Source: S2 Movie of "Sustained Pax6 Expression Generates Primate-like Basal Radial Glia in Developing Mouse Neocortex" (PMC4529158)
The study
The authors keep Pax6 expression high in neurogenic progenitors of embryonic mouse neocortex and examine what this does to the progenitors and their offspring. Tamoxifen-treated Tis21-CreERT2 heterozygous embryos are electroporated in utero at E13.5 with a floxed plasmid; Cre removes a membrane-GFP cassette and switches on Pax6 plus nuclear RFP.

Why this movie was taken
To follow a basal radial glia cell (a progenitor that divides away from the ventricular surface and has a process at mitosis) and its progeny in the Pax6 condition. An organotypic slice of E14.5 dorsolateral telencephalon was imaged by confocal microscopy. The grey signal is residual membrane-GFP, probably in single optical sections as in the matching figure; RFP is not shown. Frames are 21 min apart, 24.9 h in total; no scale bar is given. Yellow arrow: mother cell; white arrows: its basal process. The view starts as one panel and is later two, framed green and red, with matching arrows for the two daughters' lineages.

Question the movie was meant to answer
How does the marked cell behave, and what becomes of its progeny during imaging?

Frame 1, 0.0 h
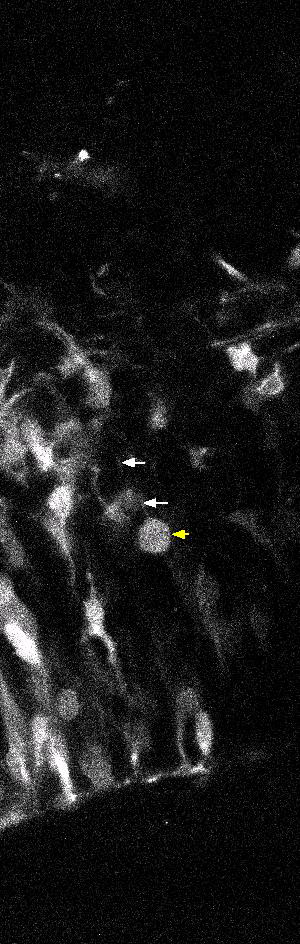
The developing cortical wall is built by progenitors whose divisions are sorted by position. Apical radial glia span the wall and divide at the ventricle; here their elongated bodies and processes converge on the ventricular surface at the bottom. Their progeny move basally into the subventricular zone, where in mouse most become intermediate progenitors that retract their processes before mitosis and usually divide once into two neurons. Basal radial glia, which keep a process through mitosis and can self-renew, are scarce in mouse but abundant in species with expanded cortex. Pax6 normally falls as progenitors become neurogenic; Tis21-driven Cre holds it high in these cells, testing whether that promotes basal radial glia-like behaviour. Membrane-GFP made before recombination persists and outlines cells, but without RFP this view cannot itself confirm Pax6 expression.

The mother cell is already well away from the ventricle, probably in the subventricular zone. Its smooth, nearly spherical body, unlike its spindle-shaped neighbours, suggests it has rounded up for mitosis. Its even fill does not help, because the label fills other bodies here just as evenly and chromosomes are unlabelled. The marked basal process is very faint and runs beside another labelled cell, so its continuity is hard to judge in what is probably one optical section. No division is visible yet.

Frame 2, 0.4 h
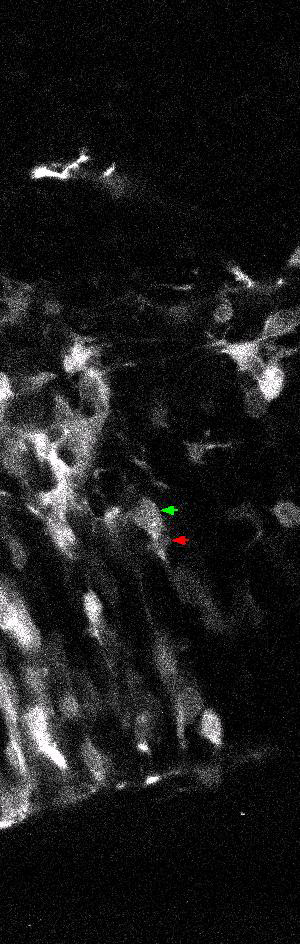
The mother cell has divided within one 21-min interval, which supports the earlier reading that it was rounded up in mitosis, probably close to anaphase. Two daughters now sit in contact where the single sphere was. They lie one above the other along the apical-basal axis, the green-arrow daughter toward the pia and the red-arrow daughter toward the ventricle, so the spindle was probably oriented roughly along that axis. Such a division can send the basal process mainly to the basal daughter.

The daughters already look different: the basal one is broad and rounded, while the apical one is narrow and tapers toward the ventricle, perhaps re-extending a process as it loses mitotic rounding. A single optical section could exaggerate this difference, so it does not show unequal size or fate. Short, thin segments lie basal to the pair, but none can be traced continuously to either daughter, so inheritance of the process remains unresolved here.

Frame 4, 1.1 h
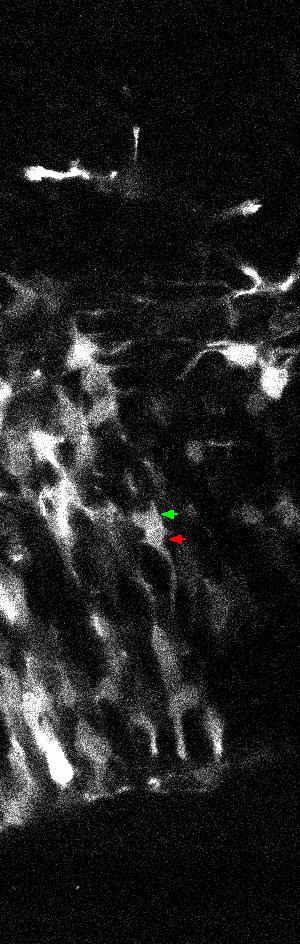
The daughters are leaving the rounded mitotic state and becoming polarised while still pressed together, with no clear boundary between them. From the apical end of the pair, at the red-arrow daughter, a thin process now curves toward the ventricle for roughly two cell-body lengths. This supports the earlier suggestion that this daughter was extending a process. A faint segment lay along the same path 21 min earlier, so the process could be quickly growing, probably by actin and microtubule extension, or an existing one drifting into the optical section. It fades before the ventricular surface, so apical attachment is not shown. A second thin process beside it continues into a radial glia-like cell below and probably belongs to that cell.

The green-arrow daughter now narrows basally, toward a thin segment that nearly meets it. This fits a basal process kept or regrown after division, but a gap leaves its inheritance unsettled. Process-bearing daughters suit basal radial glia, though migrating newborn neurons also extend processes.

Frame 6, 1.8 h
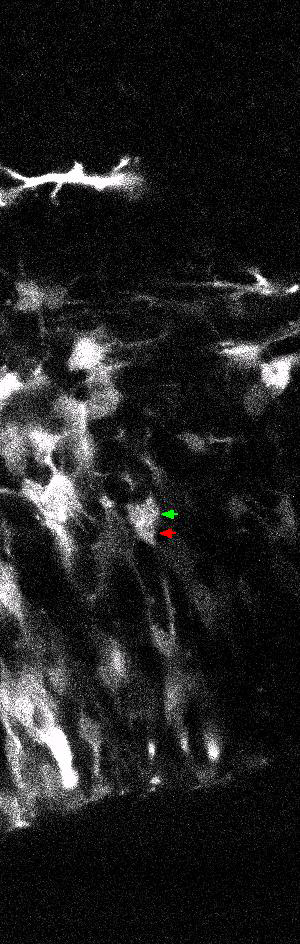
The daughters stay pressed together at the site of division and have not begun to migrate apart. About 21 min before this frame the pair was compact, with a thin brighter line crossing it between the two arrows. This is probably their apposed membranes, where two layers of membrane-GFP meet, so it fits separate cells after cytokinesis. The pair has since become wedge-shaped, tapering toward the ventricle at the red-arrow daughter, which suggests that cell is still polarising.

The process evidence is now weaker. The curved process I assigned to the red-arrow daughter is separated from it by a gap, and its remaining segment runs down to a radial glia-like cell below, so it may belong to that cell. Retraction or a shift out of the optical section could also explain the gap. A fainter strand lies below the pair's apical tip, and the basal segment still lies close to the green-arrow daughter, but neither has a proven connection. Fate remains open.

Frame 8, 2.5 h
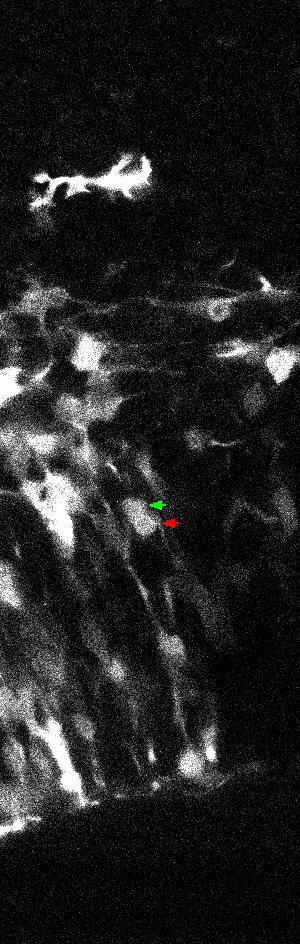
The daughters remain paired at the site of division about two hours after it, and neither is clearly migrating. Their apical taper has softened into a compact, two-lobed pair, so the polarised shape at the red-arrow daughter was not stable. A tapered end withdrawing as the cell probes, or a small shift in optical section, could explain this.

The process I first gave to the red-arrow daughter more likely belongs to the radial glia-like cell below, whose basal fibres now run up toward the pair, one passing beside it. The strand basal to the green-arrow daughter also seems to skirt the pair, so inheritance of the mother's process remains unproven.

Below them, a labelled cell near the ventricle goes from slender to oval to round at the surface within about 40 min. This probably shows an apical progenitor finishing interkinetic nuclear migration and rounding for mitosis, although no division is visible. If so, progenitors in this slice are still cycling.

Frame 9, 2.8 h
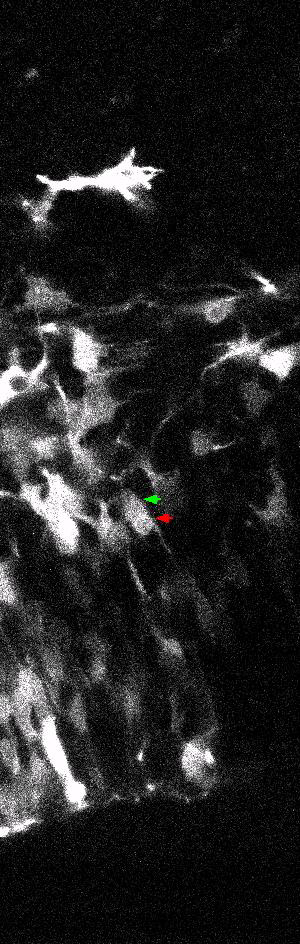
The daughters still stay together where they were born, and the pair is again drawn out along the oblique radial axis after its compact phase. Repeated lengthening and shortening fits young cells remodelling their cortex and probing before they commit to migration, although small shifts in optical section could mimic it. A short, thin process now leads toward the ventricle from the red-arrow daughter's apical end. It may be a new protrusion, but a radial fibre passed the same spot 21 min earlier, so ownership is uncertain.

At the ventricle, a brightly labelled radial cell again ends in a rounded bulb at the surface, below a thick trunk. The bulb was already there at 1.4 h and sat just above a narrow endfoot at 2.5 h, so it is a standing swelling of the apical end that shifts slightly rather than a cell body newly arriving by interkinetic nuclear migration; the nucleus is unlabelled. The apical cell that had rounded up nearby remains at the surface, with no resolved division.

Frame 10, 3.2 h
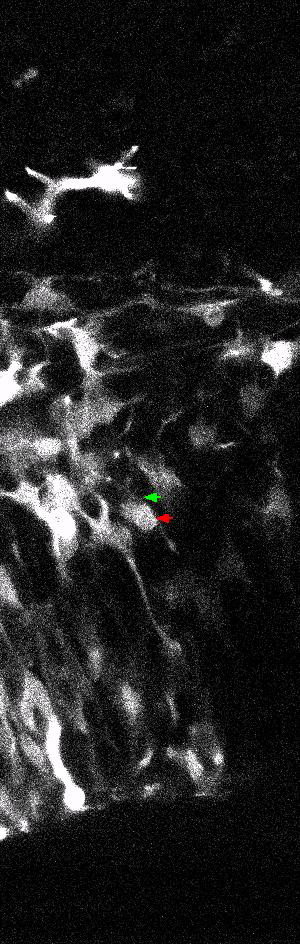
The daughters are still together at their birthplace, so the pause before any migration continues. The red-arrow daughter looks compact and bright, while the green-arrow daughter is faint, perhaps because it is slipping out of the optical section. A short process stays just apical to the red-arrow daughter, which makes a real protrusion more plausible, but its attachment is still not resolved.

A neighbouring forked cell beside the pair now shows its own long process almost unbroken down to a small swelling nearer the ventricle. This is a different fibre from the curved process seen apical to the red-arrow daughter at 1.1 h: the two ran side by side, separated by less than a cell body, until 2.5 h, and only the neighbour's is clear now. The ownership of the curved process therefore stays open between that daughter and the radial cell below.

At the ventricle, the bright radial cell keeps its rounded apical bulb while its trunk thins and bends, and no division follows. The nearby rounded apical cell has broken into a narrow bright body and a fainter neighbour; it may have divided, although the missing cleavage stage and a focus shift leave that unproven.

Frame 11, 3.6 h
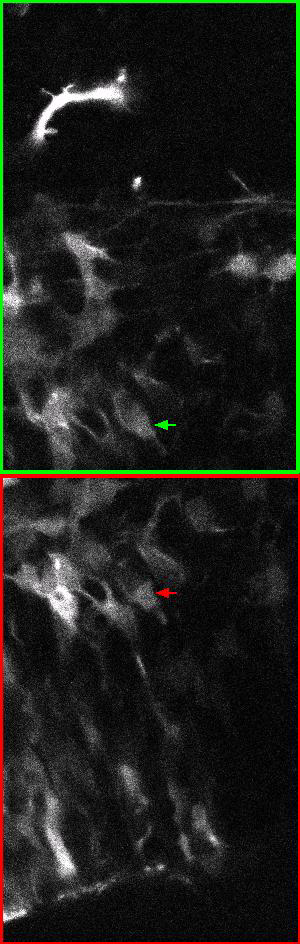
The daughters are still beside each other at their birthplace, but they now appear to lie at different depths in the slice. The view splits into a panel for each, and the landmarks they share, including the forked neighbouring cell, place both marked cells at almost the same radial level. The panels are therefore probably separate optical sections, which supports the earlier suggestion that the green-arrow daughter faded by leaving the focal plane. One daughter sliding past the other, or tilting of the pair, could explain this better than migration toward the pia.

The green-arrow daughter is an elongated spindle tapering toward the ventricle, whereas the red-arrow daughter looks small and compact. Both may be polarising, but each section cuts its cell differently. A short process lies just apical to the pair in both panels, so it cannot be given to the red-arrow daughter alone.

At the ventricle, the bright radial cell now ends bluntly without its bulb; with a changed plane, this does not show division.

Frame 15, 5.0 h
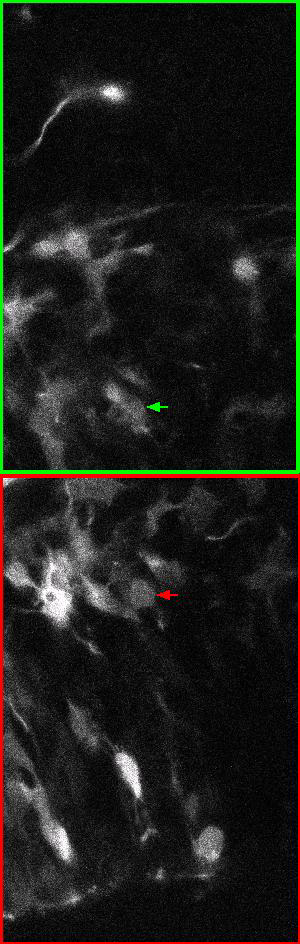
The two daughters stay in their shared birthplace while their shapes diverge. The red-arrow daughter becomes rounder and fuller, and by now has a smooth outline. Renewed mitosis is unlikely about five hours after birth, since embryonic cortical cycles generally last much longer, so this is probably post-mitotic growth, loss of polarity or a section through its widest part. The green-arrow daughter remains an oblique spindle; short projections at its apical end come and go, fitting probing more than committed migration.

At the ventricle, a round, evenly filled cell appears within 21 min and persists, probably an apical progenitor entering mitosis. It lies where I suggested an earlier division, so that division is now less certain: the cell may never have divided, or another may have taken its place.

Far basal to the pair, a bright process loses its side twigs and its shaft then thins. Retraction would explain this, but so would drift out of focus.

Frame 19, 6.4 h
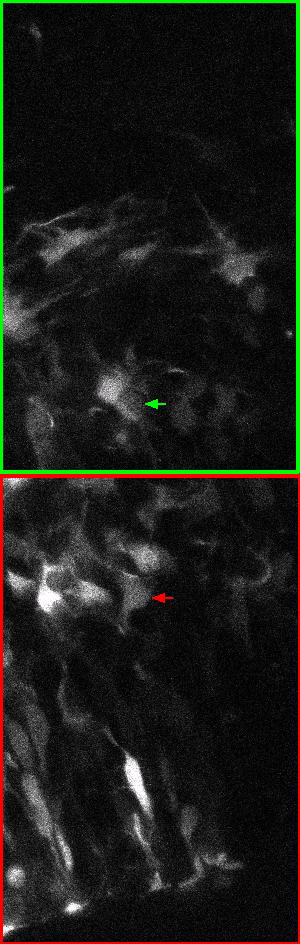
The red-arrow daughter gives up its round shape and becomes angular, probably entering a multipolar state. Its smooth outline develops corners from 5.7 h, and by 6.4 h it has concave sides, short basal points and a tapered apical extension. It has not divided, which supports the earlier view that its roundness was not mitosis. Newborn neurons and interphase intermediate progenitors can both be multipolar in the subventricular zone, so fate stays open. The green-arrow daughter is harder to read because a brighter rounded body with fine projections now abuts or overlaps it; neither daughter has clearly migrated.

At the ventricle, the round cell becomes lumpy at 5.7 h, with a small extra profile beside it, and then only irregular remnants are left. It may have divided, but no cleavage or clear daughter pair is seen, and loss of focus would also fit.

Far basally, the bright tip stays distal, even edging outward, while its shaft fades, and then disappears. My suggestion of retraction is therefore less likely than loss of focus.

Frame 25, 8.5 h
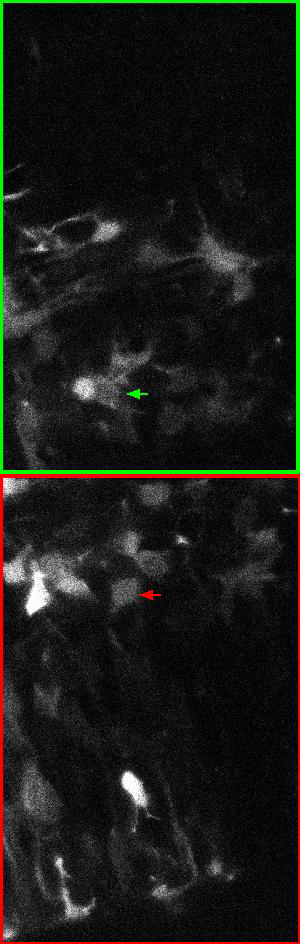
The red-arrow daughter gives up its multipolar shape and rounds again, so that state was a passing phase rather than a commitment. It keeps corners and an apical taper until 7.5 h, then pulls in to a smooth, compact body that persists to 8.5 h without dividing. Its profile stays clearly smaller than the mother's was in mitosis, so cycles of actomyosin-driven protrusion and contraction explain this better than mitotic rounding, though sectioning contributes. The green-arrow daughter stays near its birthplace as a faint, smooth oval body pressed against the brighter cell, which becomes compact and round. The bright cell sends an apical process along the daughter's flank from about 6.8 h; it is a fine strand by 7.5 h and is gone soon after.

A bright neighbour of the red-arrow daughter shows a long curved process at 7.1 h, which is then seen in pieces and lost by 8.5 h. This fits rapid extension and retraction, or passage through the focal plane.

Nearer the ventricle, the bright spindle-shaped cell loses its visible basal process and becomes blunt, while fine branches show apically. It may be reversing polarity, but it has not moved far.

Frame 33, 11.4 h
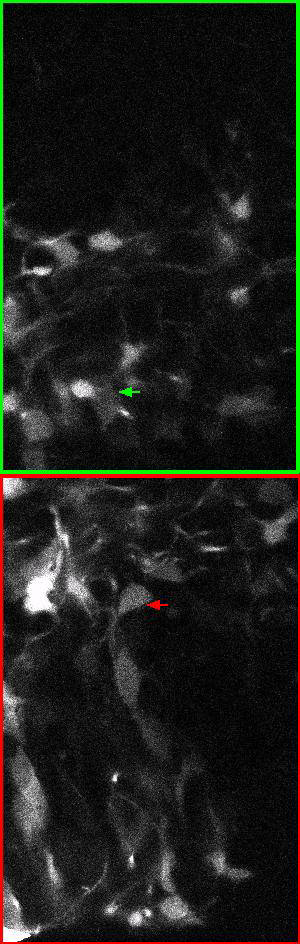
The red-arrow daughter leaves its second rounded phase and polarises along the radial axis, more persistently than before. A short apical tail appears by 8.9 h, the body becomes a wedge drawn out toward the ventricle by 9.6 h, and this taper holds through 11.4 h. A short basal prong seen at 10.0 h is not maintained, so apical polarity is probably being stabilised by microtubules while other protrusions are withdrawn. The cell body barely moves and does not divide.

The apical process soon meets a long radial fibre, so its length and any ventricular contact remain unproven. On that fibre, a swelling emerges by 10.0 h and fills into a spindle-shaped body just apical to the daughter. This could be a nucleus moving basally or a young cell climbing, although focus may contribute.

The green-arrow daughter stays faint beside its brighter neighbour. Nearer the ventricle, the bright spindle cell shrinks to fragments by 10.0 h; death or loss from the section fits better than my suggested polarity reversal.

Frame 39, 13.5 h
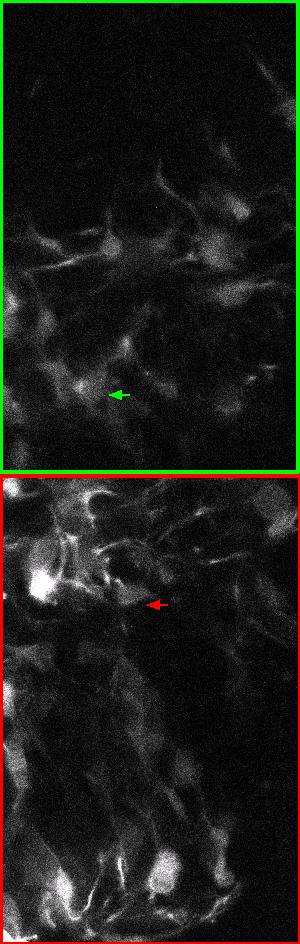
The red-arrow daughter loses the apical polarity I had called more persistent. Its taper still meets the radial fibre until about 12.4 h, then the body becomes compact and by 13.5 h lies flattened, elongated obliquely to tangentially with no visible apical tail. This fits process withdrawal and reorientation, as in multipolar cells, but the fibre and the spindle-shaped body beside it fade too, so a focus shift contributes. It has neither divided nor clearly migrated. The green-arrow daughter remains near its birthplace, within an irregular, branched cluster, as its bright neighbour dims.

Near the ventricle, a spindle-shaped cell body descends along its radial process from about 12.4 h and is a plump, rounded body close to the surface by 13.5 h. This probably shows interkinetic nuclear migration toward apical mitosis, which is typically dynein-driven, and suggests progenitors are still cycling.

Far basal to the daughters, tangentially branched cells extend short pial prongs, probably while exploring for a migration direction.

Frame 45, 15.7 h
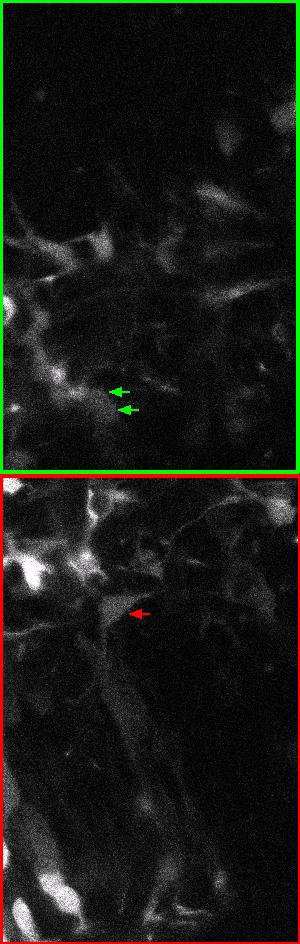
The green-arrow daughter has probably divided at its birthplace, about 15 h after its own birth, so the mother seems to have made at least one cycling progenitor. Its faint body becomes broader, smoother and brighter at the end of the branched cluster at 15.3 h, which fits mitotic rounding, and 21 min later two arrows mark adjacent profiles there. It abuts a bright neighbour and no cleavage or boundary is resolved, so the division rests largely on the arrows. A process at mitosis cannot be traced, leaving basal radial glia and intermediate progenitor identities both possible.

The red-arrow daughter does not divide. It regains a triangular body by 13.9 h and keeps an apical process through 15.7 h, while a thin tip extends obliquely from its basal side. This quick return suggests the lost polarity I reported at 13.5 h was partly a focus shift. The process merges with a long strand toward the ventricle, but its own length and any apical contact remain unproven.

Near the ventricle, the cell that had descended and rounded by 13.5 h is replaced within 21 min by two touching bodies, a round apical one and a wedge-shaped basal one. This is probably its division at the end of interkinetic nuclear migration, although a second cell entering the section could look the same.

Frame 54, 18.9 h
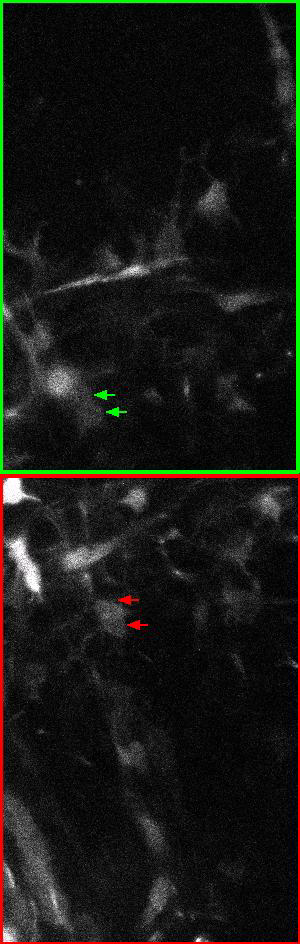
The red-arrow daughter divides too, so the mother has probably produced two cycling progenitors that divide about two hours apart, roughly 15 and 17 h after birth. The cell keeps its oblique basal tip through 17.1 h, while its apical process fades from about 16.4 h. At 17.4 h it has rounded into a smooth, nearly spherical body about as large as the mother was in mitosis, and larger than in its earlier rounded phases. By 17.8 h a two-lobed profile with a shallow waist takes its place, one lobe under each arrow, and then becomes a compact body. This is the sequence expected of mitosis and cleavage, although chromosomes are unlabelled.

Neither the basal tip nor the apical process is visible on the rounded cell, so this daughter may have withdrawn its processes, as mouse basal progenitors typically do to the apical process before mitosis (PMC2398773). A process outside this section would be missed. In mouse, intermediate progenitors mostly divide once into two neurons, so two dividing offspring suit basal radial glia-like amplification by the mother, whatever the daughters' own type. Both new pairs stay at their birthplaces.

Beside the red lineage, a branched cell elongates obliquely with one thick process by 18.5 h, probably turning from multipolar to bipolar before migrating.

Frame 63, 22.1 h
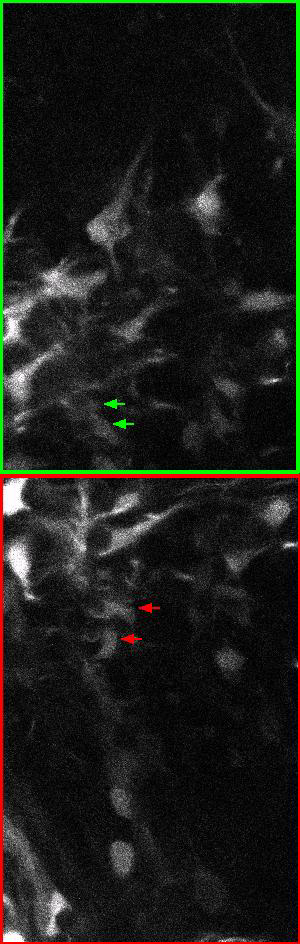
The red-arrow daughter's progeny now part into two visible cells, which bears out the division seen at 17.4 to 17.8 h. From 19.2 to 21.3 h they look like one body, first angular, then a wedge tapering toward the ventricle, so the sisters stay pressed together for about four hours. At 21.7 h a dim boundary splits the wedge into a broad basal bar and a narrow apical stem, and by 22.1 h a dark gap separates a broad, tangentially drawn basal profile from a slender, curved apical one. Loss of adhesion and independent protrusion probably drive this, though a focus shift may help reveal the gap. Both stay near their birthplace.

The green lineage's pair remains faint and unresolved as its bright neighbour fades.

The oblique cell beside the red lineage may begin migrating: after 21.0 h a soma appears about one body length further along its thick process, as in nucleokinesis, supporting the earlier multipolar-to-bipolar reading. The optical section also shifts at 21.3 h, but the soma is still advanced at 21.7 h, when the cells near the ventricle look as they did before. Far basal to the green pair, a rounded cell now shows a pia-directed process, but changed focus could expose it.

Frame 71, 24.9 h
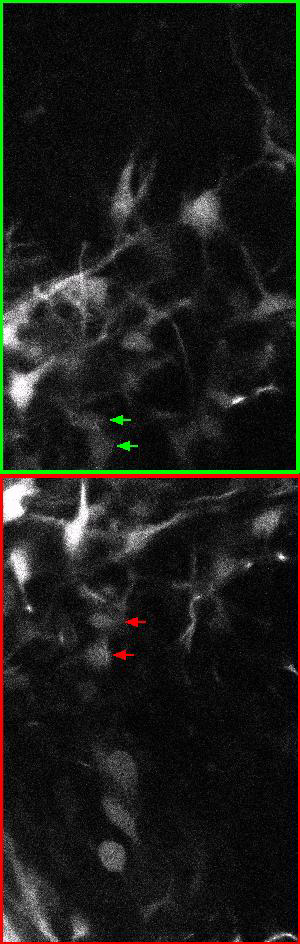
The red-arrow daughter's progeny remain two separate cells, which strengthens the case that this daughter divided. Their profiles touch again from 22.4 to 23.1 h, are clearly separate from 23.8 h, and end as two small, compact bodies about one mother-cell diameter apart, close to their birthplace. The green pair stays faint, its two arrows slightly further apart, with no resolved boundary. By the end, the mother has therefore probably produced four cells through two rounds of division, which fits basal radial glia-like amplification. Neither process inheritance nor final fate is proven.

Basal to the green pair, a cell with a pia-directed process advances by up to a body length relative to its neighbour, loses its rear process and shows a forked leading process by 24.5 h. This is probably a neuron migrating by nucleokinesis with a branched leading process.

The oblique cell beside the red lineage gains little further ground, so the migration I reported there was brief or paused. Just basal to the red pair, a bright teardrop soma with a thick pial process appears at 23.8 h, perhaps translocating or entering focus.

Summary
In developing neocortex, apical progenitors divide at the ventricle, and their basal offspring either divide again or become neurons that migrate toward the pia. Here a rounded basal progenitor (0.0 h) divides within 21 min into apical and basal daughters. Both stay near their birthplace. The red-arrow daughter alternates between compact shapes (5.0, 8.5 h) and angular or process-bearing ones (6.4, 11.4 h), probably through cycles of protrusion and contraction, although focus shifts contribute. It then rounds to about the mother's mitotic size at 17.4 h, without visible processes, and is two-lobed by 17.8 h. Its progeny stay pressed together until 21.7 h, part by 22.1 h and are two compact cells at 24.9 h. The green-arrow daughter is fainter; it probably divides near 15.7 h, but its pair stays unresolved. Around them, cell bodies move toward the ventricle and round up (2.5, 13.5 h), and one is replaced by two touching bodies at 13.9 h, suggesting that apical progenitors keep cycling. One basal cell probably migrates as a neuron (24.5 h).

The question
The movie answers it partly. The mother clearly divides away from the ventricle (0.0 to 0.4 h). Her daughters probably both divide, giving four cells by 24.9 h. The red division is well supported by rounding, a two-lobed profile and later separation (17.4, 17.8, 22.1 h), while the green division (15.7 h) rests largely on the arrows. This fits amplification through proliferative daughters, rather than one terminal division into two neurons. The basal process is faint at 0.0 h and cannot be traced through mitosis or into a daughter, so basal radial glia identity relies on the authors' annotation. Final fates are unknown, and with no RFP or control shown, the movie cannot attribute this behaviour to Pax6.

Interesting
1. The mother's daughters lie along the apical-basal axis at 0.4 h. Such a division could pass the basal process to one daughter, yet both probably divided again, so unequal inheritance need not set cycling ability. The red-arrow daughter even shows no process when it rounds (17.4 h), so a basal radial glia-like mother might amplify through intermediate progenitor-like daughters. I am fairly sure of the axis, unsure about processes outside the section. Three-dimensional imaging with membrane and chromosome labels, followed by fate staining, would test this.

2. The sisters probably divide about two hours apart, after roughly 15 to 17 h. Published cycle lengths for mouse intermediate progenitors at E14.5 are about 26 h for neurogenic and 29 h for progenitor-producing cells (values of Arai and colleagues, cited in PMC6744691), so high Pax6 might shorten the cycle. Confidence is low: there is one lineage, only the red mitosis is resolved, and single-cell cycles vary around population averages. A cell-cycle reporter in Pax6 and control slices would test it.

3. The red-arrow daughter changes shape repeatedly without leaving its birthplace, and then divides. Multipolar form may therefore be a reversible interphase state of a cycling progenitor, not a sign of neuronal commitment. Confidence is moderate, given the sectioning. Volumetric imaging with actin labelling, myosin inhibition and Tbr2 or NeuroD1 staining would help.

